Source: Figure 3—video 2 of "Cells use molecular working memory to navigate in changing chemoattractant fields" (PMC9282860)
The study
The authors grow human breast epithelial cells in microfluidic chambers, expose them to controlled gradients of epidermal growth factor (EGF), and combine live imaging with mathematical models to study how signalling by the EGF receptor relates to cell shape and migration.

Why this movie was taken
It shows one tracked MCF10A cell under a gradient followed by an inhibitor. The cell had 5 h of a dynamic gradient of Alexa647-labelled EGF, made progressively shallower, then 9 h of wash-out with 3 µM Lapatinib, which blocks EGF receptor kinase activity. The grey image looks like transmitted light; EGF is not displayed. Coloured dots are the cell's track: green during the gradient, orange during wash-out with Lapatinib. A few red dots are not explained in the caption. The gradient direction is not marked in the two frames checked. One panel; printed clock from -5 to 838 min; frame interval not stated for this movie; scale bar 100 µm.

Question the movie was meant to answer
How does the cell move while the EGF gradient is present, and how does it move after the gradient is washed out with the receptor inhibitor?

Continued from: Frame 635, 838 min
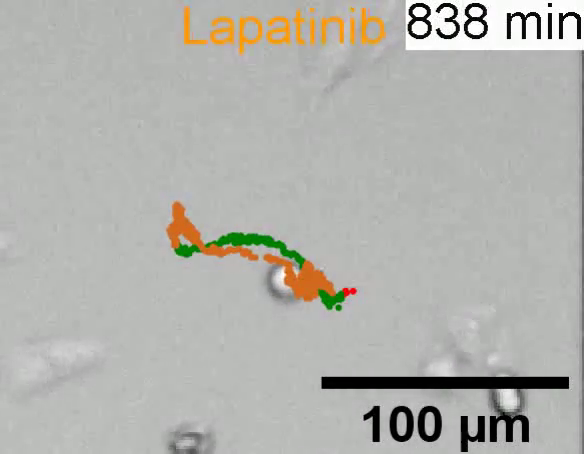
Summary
EGF receptor signalling biases actin-driven protrusion in these breast epithelial cells, while myosin draws the rear forward; this machinery is known from other work and was not imaged here. Before EGF, the followed cell is a thin spindle. It hesitates for most of an hour, then moves up the displayed gradient from about 54 min, in bursts that alternate compact and spread shapes. By 300 min it lies roughly 65–70 µm from its start, after allowing for about 5 µm of early drift shared by the whole field.

After wash-out with Lapatinib it continues about 11 µm along its own axis, across the former gradient, until 340 min, then turns back and nearly stops. It contracts by 476 min and is round by 500–508 min. From about 553 to 622 min it travels some 47 µm down the former gradient. It then mostly stalls and rocks, briefly throwing out lobes at 758–761 min, and ends round at 838 min, about 40 µm down-gradient of its wash-out position. Protrusion and contraction therefore probably continue without receptor activity, but sustained orientation and spreading do not.

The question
For this cell, the movie clearly describes the motion: mostly persistent, up-gradient migration with EGF (65–300 min, summarised by the 278 min track), then loss of that bias with turning, reversal and long pauses under Lapatinib (409–838 min; compare 508, 644 and 838 min). Movement itself persists, and the fastest stretch after wash-out runs down-gradient.

It only partly answers why, because wash-out and inhibition coincide here. The same study's movie of wash-out without inhibitor (Figure 3—video 1) helps: that cell keeps moving toward the former EGF side for another 47 µm or so, until about 580 min, with a broad spread front for much of that time, then stalls. Losing EGF alone thus did not end directed movement in that cell, which favours continued receptor kinase activity as the carrier of the bias. This is one cell per condition, however, and the EGF shading looks schematic. Random turning, flow or declining health remain possible here, and the brief early continuation (302–340 min) runs across the gradient, so it is not clear directional memory.

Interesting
1. The followed cell nearly retraces its outward route under Lapatinib (553–644 min), a few micrometres away. Other epithelial cells leave footprints containing fibronectin and laminin that attract them to visited ground (PMC8257581). Confidence is low: it is one path, later retreats weaken it, and those footprints increased spreading, whereas this cell ends round. Test by staining laminin and fibronectin along tracks, counting retracing in many cells, and blocking α3β1 or α6β4 integrin.

2. An edge cell rounds by 516 min, furrows at 566 and forms two bodies by 569; a cell below the long down-gradient neighbour rounds by about 650 min and looks double from about 727. In the restriction-point model, cells past that point no longer need mitogens, although some exit the cycle even afterwards (PMC10692125). Confidence is high for the first division and moderate for the second, which the label partly hides. Test with FUCCI and histone reporters.

3. The followed cell rounds without dividing, yet later moves at about 1.1 µm/min, roughly twice its EGF-phase bursts. It may switch to weakly adherent, contractile migration, which the brief lobes would fit. Confidence is moderate for the shape change and low for the mechanism. Test with paxillin and actin reporters, myosin inhibition, a viability dye, and stopped or reversed flow.

